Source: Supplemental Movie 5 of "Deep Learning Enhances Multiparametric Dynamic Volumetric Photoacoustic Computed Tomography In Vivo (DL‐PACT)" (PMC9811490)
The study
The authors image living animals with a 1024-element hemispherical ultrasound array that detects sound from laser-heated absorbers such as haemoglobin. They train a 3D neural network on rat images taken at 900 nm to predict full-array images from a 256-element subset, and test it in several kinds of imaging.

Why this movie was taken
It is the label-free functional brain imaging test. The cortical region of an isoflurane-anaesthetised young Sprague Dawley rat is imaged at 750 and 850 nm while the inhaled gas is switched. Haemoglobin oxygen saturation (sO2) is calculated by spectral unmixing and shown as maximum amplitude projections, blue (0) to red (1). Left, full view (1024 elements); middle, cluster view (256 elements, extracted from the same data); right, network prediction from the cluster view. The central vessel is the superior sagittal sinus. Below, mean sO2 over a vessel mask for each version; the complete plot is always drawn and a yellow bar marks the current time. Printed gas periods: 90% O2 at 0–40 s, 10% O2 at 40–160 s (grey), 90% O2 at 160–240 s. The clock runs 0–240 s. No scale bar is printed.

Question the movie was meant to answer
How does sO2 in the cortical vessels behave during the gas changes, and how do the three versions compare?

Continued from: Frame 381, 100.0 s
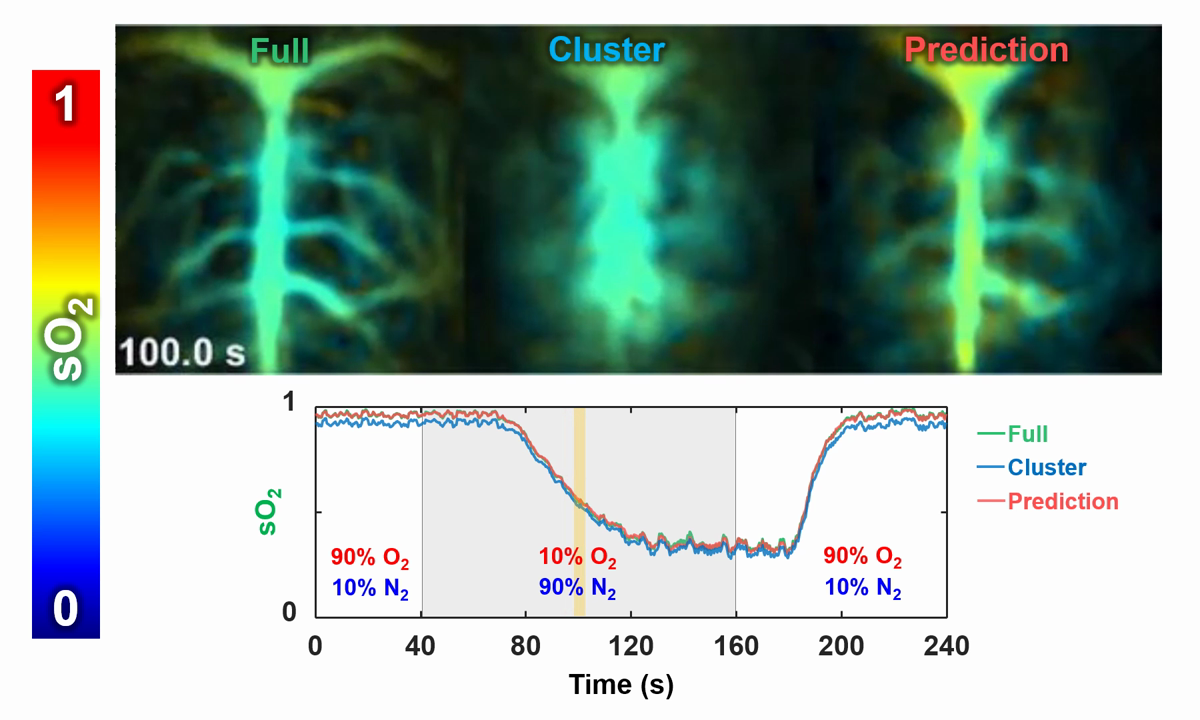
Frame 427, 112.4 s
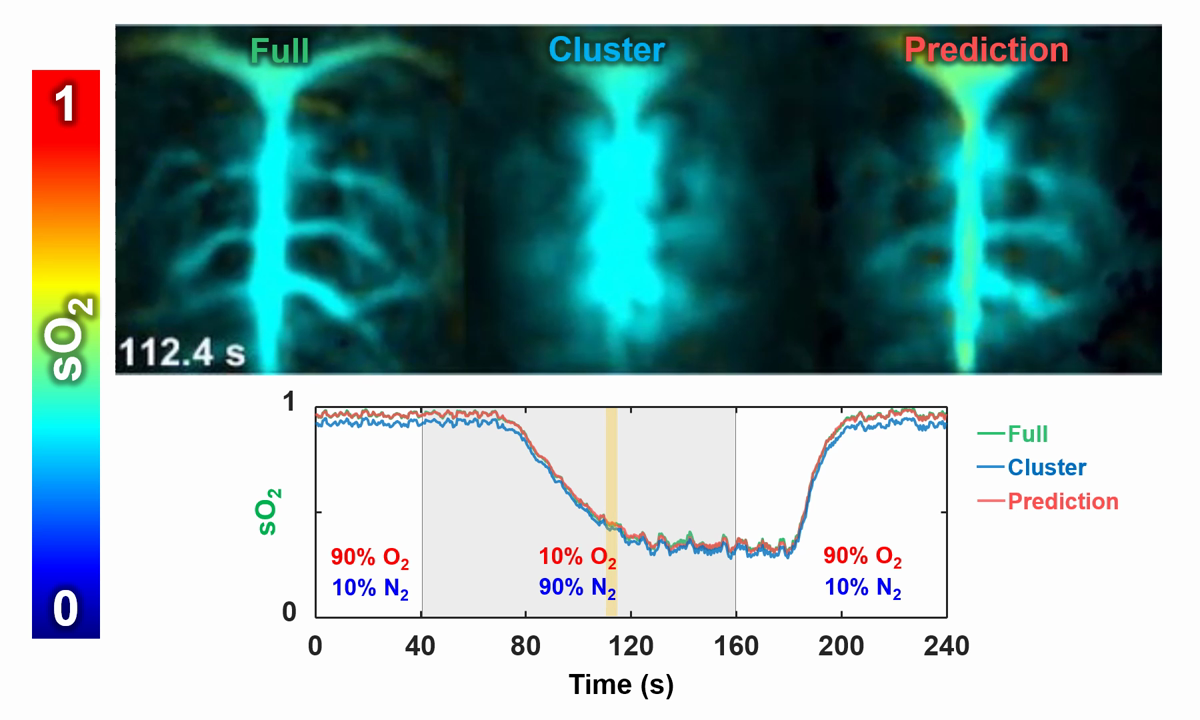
The cortical circulation begins to settle toward a new, hypoxic balance. Venous haemoglobin still loses oxygen, but the full-view mean falls only from about 0.55 to 0.44 over 12.4 s, and its pace eases from about 0.011 to 0.007 per second. The gap to the later plateau near 0.34 about halves, as expected if lung and arterial oxygen are approaching the level set by 10% O2. Increased blood flow could also slow the fall, but flow is not measured and the veins show no sustained widening.

The mid-sinus and most tributaries reach one identical lowest value on the maps by about 105–110 s, near 0.37 on the printed scale, while the plotted mean keeps falling. The display has probably met its lower limit, so the lateral branches matching the sinus cannot be read as real convergence. The confluence and its arms are still above that limit and still falling. A faint streak beside the sinus near the confluence also falls but stays better oxygenated, as a small artery might, though bias in a weak signal could do the same.

The predicted sinus remains above the limit, so it still reads too high, but its error against the full view can no longer be sized.

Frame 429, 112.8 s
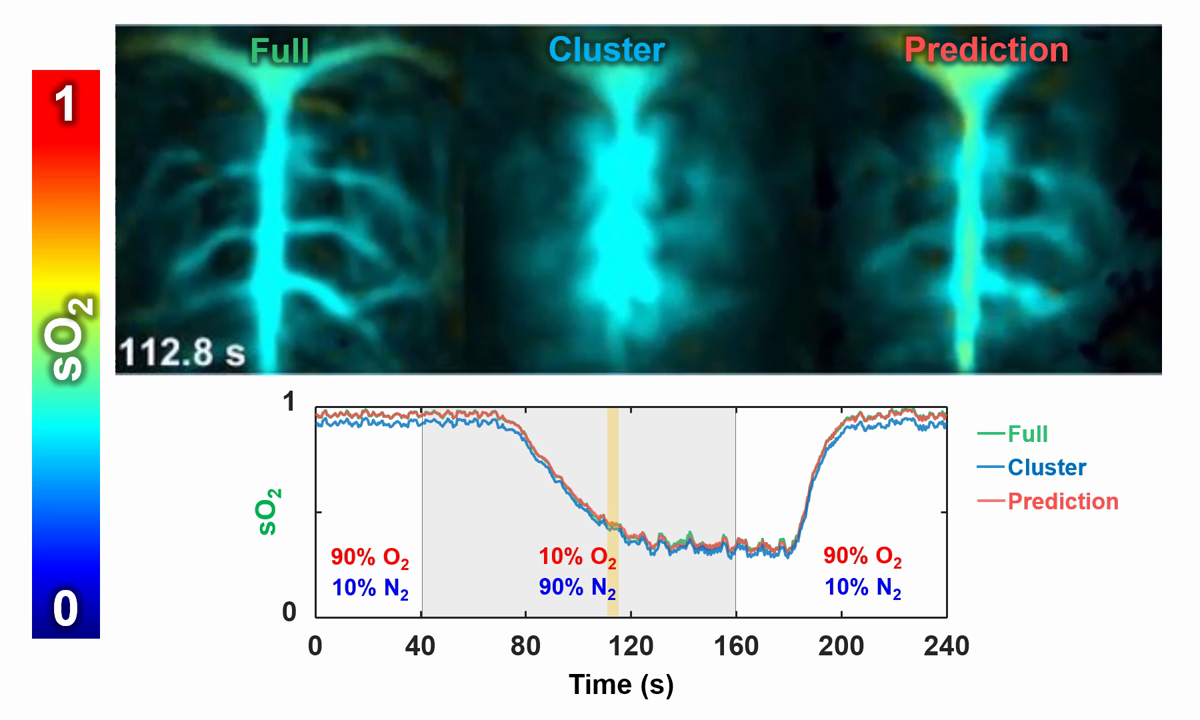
The cortical circulation shows no detectable change in oxygenation over these 0.4 s, and that fits its slow approach to hypoxic balance. At the recent pace of a little under 0.01 per second, venous sO2 should fall by only about 0.003, well below the ripple of the mean, which stays near 0.44. An anaesthetised rat typically fits two or three heartbeats but less than one full breath into this time, so the lungs can hardly have changed the oxygen content of the blood reaching the cortex.

The slightly better-oxygenated confluence keeps its sO2; the sinus and tributaries sit at the lower limit of the map scale, where small changes would not show. The sinus looks thinner by the end in all three views, by roughly a tenth in the full view, while the whole image weakens slightly. A brief drop in photoacoustic signal, from breathing movement or the laser, explains that better than venous constriction. The predicted sinus still reads too high along its length.

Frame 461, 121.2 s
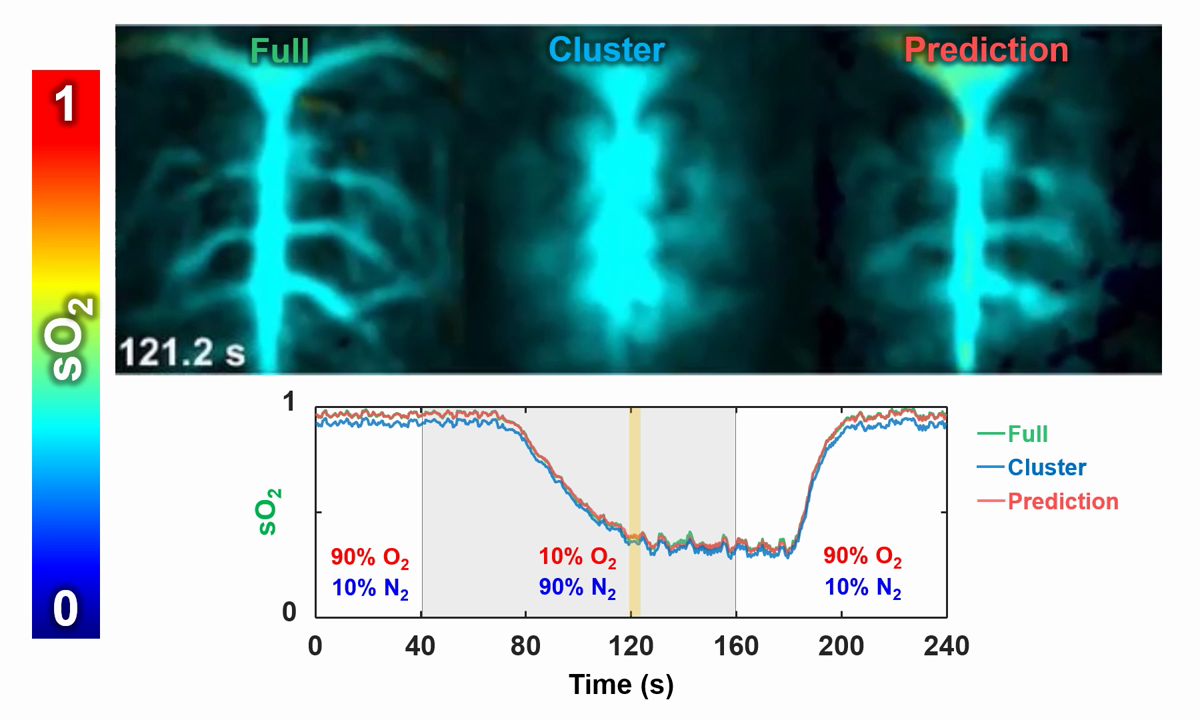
The cortical circulation is close to its hypoxic balance. Venous haemoglobin still loses oxygen, with the full-view mean falling from about 0.44 to 0.38 in 8.4 s, and the later plateau near 0.34 is now close to the plot's ripple. Arterial oxygen is probably near the level set by 10% O2, leaving tissue uptake and delivery almost matched at this low venous saturation.

The sinus outline begins to broaden during this interval, most clearly toward the confluence, where it gains roughly a tenth and keeps it beyond the usual flicker; the cluster view and prediction follow more weakly. Veins holding more blood would fit, since 10% O2 raises brain blood volume in anaesthetised rats (PMC2409813), but a stronger haemoglobin signal or a small head shift could also move the edge.

The confluence falls to nearly the same value as the mid-sinus, which is already at the display's lower limit, so this match does not show whether delay, mixing or bias held it higher. The streak beside the sinus keeps falling and stays better oxygenated than the veins. The predicted sinus approaches the same limit, so its shrinking excess does not prove a shrinking error; the remainder lies mainly at the confluence and along one arm.

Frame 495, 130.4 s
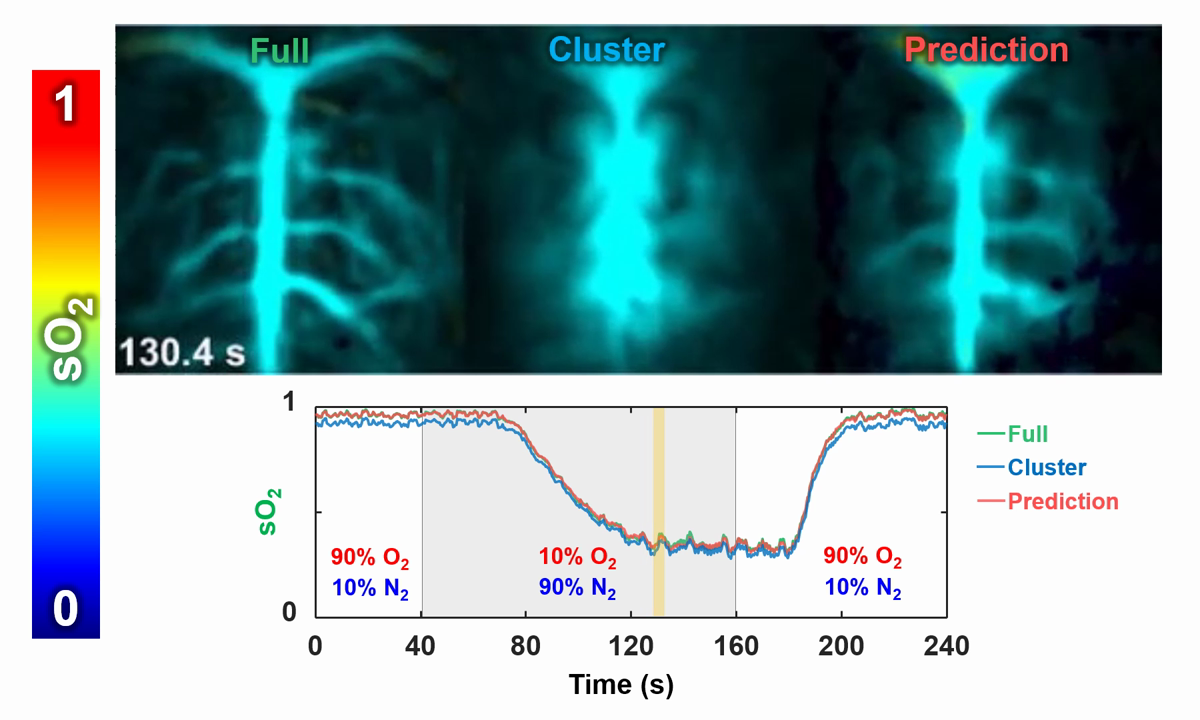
The cortical circulation has reached its hypoxic balance: the blood probably arrives with a nearly fixed, low oxygen content, and tissue removes a matching share before it drains into the sinus. The full-view mean dips from about 0.38 to about 0.33 near 128 s, then rebounds to about 0.39 by 130.4 s, so it now fluctuates around the plateau near 0.34. At typical rat haemoglobin affinity, that corresponds to venous oxygen pressure of roughly 30 mmHg.

The swings, about 0.05, exceed the baseline ripple. On the steep part of the dissociation curve, small changes in breathing or blood flow would shift saturation more, though unmixing noise could also vary with sO2. Agreement among the three versions cannot decide this, because they share the same data. The maps cannot either, because the veins sit at the display's lower limit and do not follow the swings.

The sinus keeps its broader outline toward the confluence, apart from brief thinning in the last frame that is within its flicker, so constriction is not supported. The mid-length of the predicted sinus now sits at the same display limit as the full view, leaving visible excess mainly at the confluence and along one arm.

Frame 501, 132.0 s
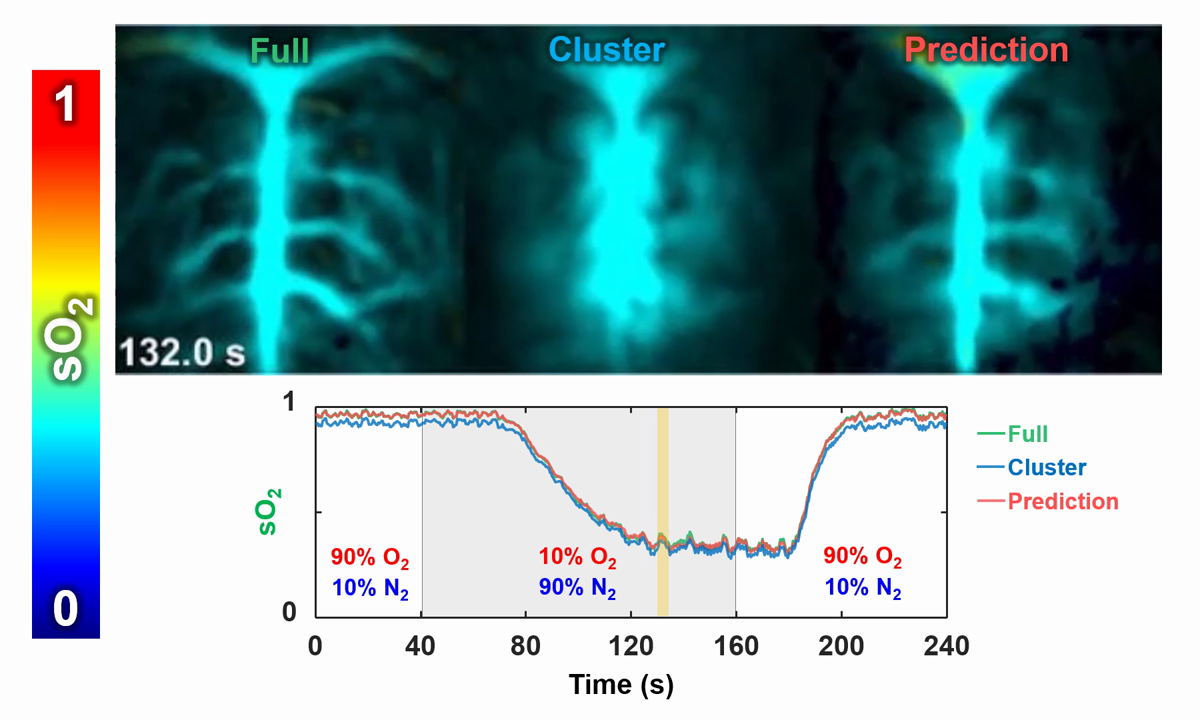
The cortical circulation stays in its hypoxic balance over these 1.6 s, with the sinus and its tributaries at the same low sO2. The small rebound that began near 128 s tops out at about 0.38 to 0.39 around 131–132 s, and the plot then turns back toward the plateau near 0.34, so it is not the start of a recovery. The rat is still breathing 10% O2.

On the complete plot, the larger plateau swings recur irregularly, several seconds to more than 10 s apart. That is too slow for individual breaths or heartbeats in an anaesthetised rat. Slow vasomotion, typically near 0.1 Hz in rodent cortex, or waxing and waning ventilation could cause them, but neither is measured, and drift in the laser or unmixing remains possible.

The full-view sinus regains its slight loss of width, further evidence against constriction. The predicted confluence and one of its arms remain too oxygenated.

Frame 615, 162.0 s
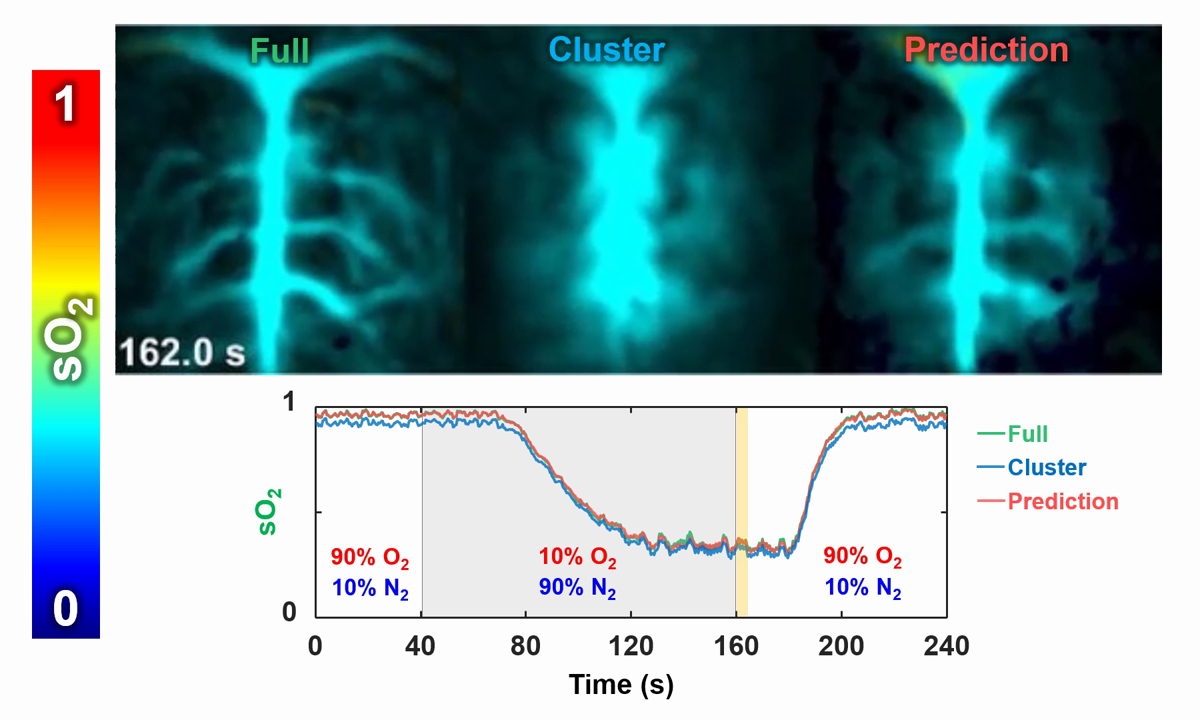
The cortical circulation holds its hypoxic balance for the rest of the 10% O2 period and for the first 2 s after oxygen is restored at 160 s. The full-view mean swings around 0.34, between roughly 0.30 and 0.40, without a trend; the sinus and tributaries stay at the lower limit of the map scale. The lack of further decline argues against a progressive failure of breathing or circulation, though neither is measured. In ventilated rats, 10% O2 brought arterial saturation to about 43% (PMC2409813). If that applies here, tissue is taking only a modest share of the oxygen from each red cell, which would fit low demand under isoflurane, raised flow, or both.

The sinus outline stays broader than before hypoxia, by about a tenth toward the confluence and about 5% at mid-length, in all three views. Blood volume in a tumour-free striatal region of those rats rose by about half at 10% O2, so fuller veins fit, but a stronger signal or a small head shift is not excluded.

The silence at 162 s is expected, because oxygen must refill the gas line and lungs before reaching these veins. One arm of the predicted confluence stays too oxygenated despite the long steady state, so this remainder looks like a persistent prediction error rather than delayed blood.

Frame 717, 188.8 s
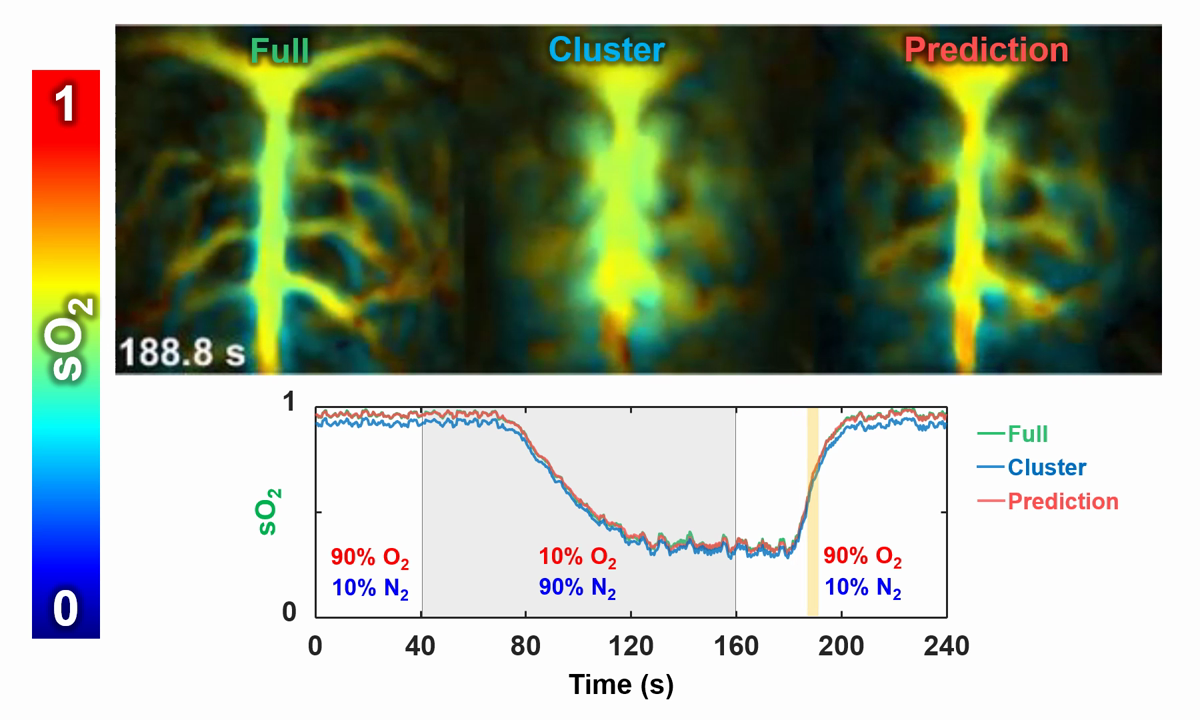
The cortical circulation is re-oxygenating: haemoglobin probably loads in the refilling lungs, so red cells still carry more oxygen after crossing the tissue. The veins stay at their hypoxic plateau until about 181 s, then the full-view mean climbs to roughly 0.67 by 188.8 s, at its fastest about three times the steepest fall. Gas mixing alone could produce this asymmetry, because oxygen pressure rising toward a very high level crosses haemoglobin's steep range early in wash-in, but reaches it late in washout. Raised ventilation or flow could help, but neither is measured; the sinus outline stays broad toward the confluence.

The streak beside the confluence and fine outer vessels recover first, outer tributaries follow, and the mid-sinus rises last, still near 0.1 below the outer tributaries on the map scale at 188.8 s. That order fits blood reaching the sinus after the vessels upstream. These branches also read higher during the fall, so delay alone cannot explain both directions; an upstream lead of about 1 s plus a steady offset of about 0.04, from mixing or unmixing bias, would.

The predicted sinus leaves the display's lower limit about 2 s before the full view, because it again reads about 0.06 too high; at the end opposite the confluence the cluster view also reads high.

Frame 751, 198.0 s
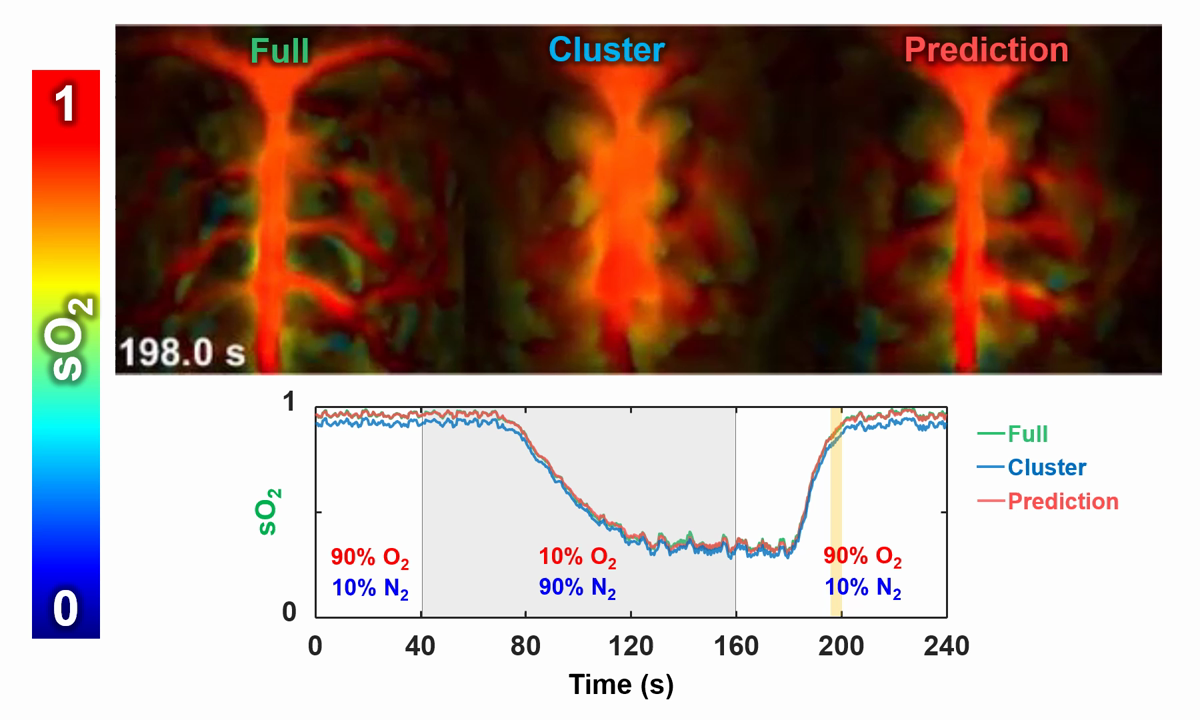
The cortical circulation has regained most of its lost oxygen, and recovery is now slowing: the full-view mean climbs from about 0.67 to 0.8 in the first 4–5 s, then only to roughly 0.9 by 198 s. Haemoglobin is probably approaching the flat top of its dissociation curve, where further rises in oxygen pressure add little saturation. The sinus outline toward the confluence remains about a tenth broader than before hypoxia, so whatever broadened it has not reversed with the oxygen. Lingering blood volume would fit, but flow is unmeasured, so post-hypoxic hyperaemia can be neither shown nor excluded.

Tributaries still read higher than the mid-sinus, but the difference shrinks, partly because the tributaries reach the upper limit of the map scale first. The low-sO2 areas between veins largely fade too, so much of their hypoxic strengthening was reversible, fitting small-vessel desaturation; a few patches persist, as at baseline.

The cluster deficit reopens to about 0.04 as sO2 rises, perhaps because blur mixes well-oxygenated veins with lower-reading surroundings. The prediction follows the mean, but its sinus stays ahead of the full view at the end opposite the confluence, by less as saturation nears.

